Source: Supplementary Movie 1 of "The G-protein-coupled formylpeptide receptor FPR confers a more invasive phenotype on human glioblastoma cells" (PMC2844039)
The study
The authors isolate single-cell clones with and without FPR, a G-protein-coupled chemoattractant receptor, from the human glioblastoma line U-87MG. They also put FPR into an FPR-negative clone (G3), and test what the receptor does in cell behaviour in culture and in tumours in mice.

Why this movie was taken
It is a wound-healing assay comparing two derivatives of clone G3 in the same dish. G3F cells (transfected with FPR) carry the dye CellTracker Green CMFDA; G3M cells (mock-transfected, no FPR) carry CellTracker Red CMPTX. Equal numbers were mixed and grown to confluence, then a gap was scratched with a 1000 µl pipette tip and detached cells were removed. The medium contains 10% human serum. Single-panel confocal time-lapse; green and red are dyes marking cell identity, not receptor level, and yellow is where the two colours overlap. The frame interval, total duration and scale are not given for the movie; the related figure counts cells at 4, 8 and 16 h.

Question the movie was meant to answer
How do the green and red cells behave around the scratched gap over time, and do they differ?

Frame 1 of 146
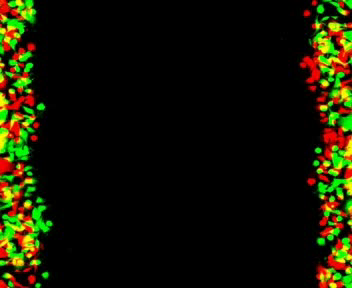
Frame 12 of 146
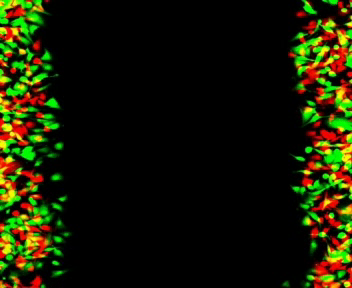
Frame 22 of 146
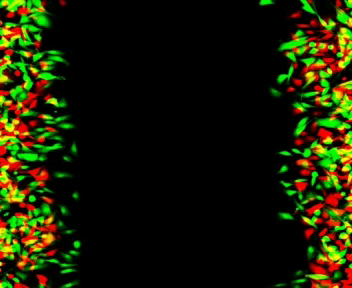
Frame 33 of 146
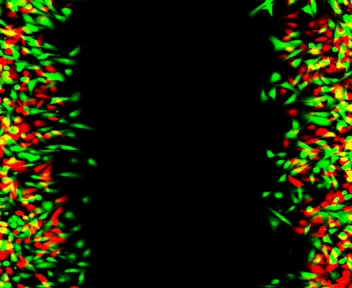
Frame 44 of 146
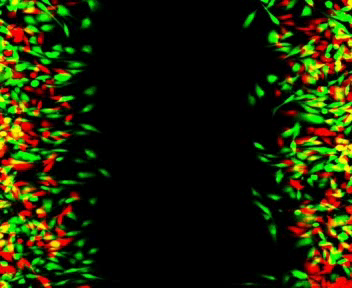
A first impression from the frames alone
The apparent G3M lag, and later acceleration, follow a delay in the copied picture. The turned copy coincides in time with CMFDA at frame 1, advances at half pace to about frame 69, then at full pace about ten to eleven time points behind. A growing and then steady lag of the FPR-negative cells is what this would produce even if all cells behaved identically. The simultaneous change of pace at both margins near frames 70-72 is hard to explain by cell biology. The visible difference therefore looks like a strong FPR effect but contains no measurement of one. Basis: timing matches from the notes; interpretation is inference.

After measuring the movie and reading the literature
The red cells are a delayed green copy
In this one movie the red "receptor-negative" cells are the picture of the green "receptor-positive" cells turned upside down and played late (42 of 42 time points fit this), so the visible lag of red behind green cannot show what the receptor does.

The movie is meant to show glioblastoma cells with FPR (green) entering a scratch ahead of matched cells without it (red). The green front does lead, on average by 14 pixels on the left and 18 on the right. Is red a measurement?

Limits first. The paper has no second movie and no raw data here, and Figure 3A is too small to test, so this concerns one posted file. Why it was made so cannot be read from pixels.

The file holds 42 distinct time points. In all 42 the red picture is reproduced by green: 41 after a half turn, one (frames 101-104) without it. Typical r is about 0.96; mirror, flip or wrong times give 0.1-0.4. Green against its own rotation never exceeds 0.084, so dense texture does not do this.

The timing is a rule. To frame 71 red advances at 0.5002 green steps per displayed step; the 11 half-step images, including one at the end, fit best as near-even blends of two green images. After that red runs ten steps late. With that rule fixed in advance, and nothing fitted, green predicts the red picture at r = 0.88-0.98 in 42/42 time points and both fronts to about one pixel on average, 3.5 at worst. Undoing the delay and swapping edges leaves differences of 0.0 and -1.2 pixels. Red speeds up at both margins near frame 70 while green slows: that is the playback change.

Against this reading: the match is not total. 88% of 10,174 red spots have a predicted partner, as few as 73% at one time point; 239 spots (2.3%) have no predicted signal at all, and 41 of them recur at the next time point. These are dim, and 237 of 239 lie on bright green of the same moment (36% after a shift), so leakage or compression is likely. A few real dim red cells are not strictly excluded; they could not set the front.

Crosstalk or decoding cannot rotate, delay and blend a channel. That red came from green, rather than the reverse, is inferred from the blends and from green's longer sequence.

The paper presents the movie as time-lapse migration without mentioning such processing. Its Figure 3 counts are neither implicated nor cleared. Figure 6C chemotaxis and independent U87 work do not rest on this movie. The nearest known work is Bik et al on repositioned duplicates in still figures; what is new is this movie, in which a time offset makes the contrast. I found no notice of it.

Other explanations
1. A real FPR effect: red cells are separate, slower cells. Against: separate cells cannot match another population's shapes at r about 0.96 after a half turn, with the opposite wound edge supplying the match. <0.01. 
2. A real red signal mixed with a copy. For: 239 dim orphan spots of 10,174, 41 recurring. Against: 237/239 lie on same-time green. Could add at most a few dim objects; 0.02 that any are real red cells. 
3. Optical bleed-through of green. Would be unturned and simultaneous; seen only as a faint diagonal and the orphan spots. It does not explain the main signal. <0.01. 
4. Codec or decoding fault. Can leave green outlines in red; cannot rotate, delay and half-step a channel. <0.01. 
5. Chance similarity of dense texture. Green against turned green max 0.084; mirror and flip max 0.13. Excluded. 
6. Red is the original and green the altered copy. Against: red has the blends and never shows green tps 32-42. About 0.02; one channel would still not be independent. 
7. A stage or camera artefact re-imaging the field turned. Against: tp 30 is unturned and lags come in exact half-steps. <0.01.

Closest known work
Nearest: PMC4941872 (passages opened), Bik et al 2016, defines 'duplication with repositioning' (shifted, rotated or reversed) in still figures. Same: a rotated copy standing for another condition. Different, and what is left as new: this specific movie, where a time offset between channel and copy itself creates the apparent biological contrast. 
PMC2844039 (opened): the source; reports faster G3F than G3M, silent on the copy. 
PMC4439437 (passages opened): U87 transwell migration to FPR1 agonists, reduced by CHIPS; independent support for the biology, different assay, nothing on the movie. 
PMC6993212 (passages opened): review citing the source paper among FPR1-glioblastoma references; the passages read do not raise the movie. 
Searches for a notice or a similar duplicated movie channel found none.

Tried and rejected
Mirror and vertical flip (median best r 0.08); unturned match (only tp 30); green self-rotation control (max 0.084); chance spot matching (11%); same-time green spots (22%). Checked for hidden real red cells: 239 dim orphan spots, 237 on same-time green. Neighbour-fit in red does not separate half-step from whole-step tps (both 0.90-0.93); only the two-source fit does. Matching Fig 3A by eye: inconclusive. Corrections to the first reader: frames 101-104 are unturned, the last two red tps are half-steps, and the left red front's speed-up is less than twofold because its green source was slowing.

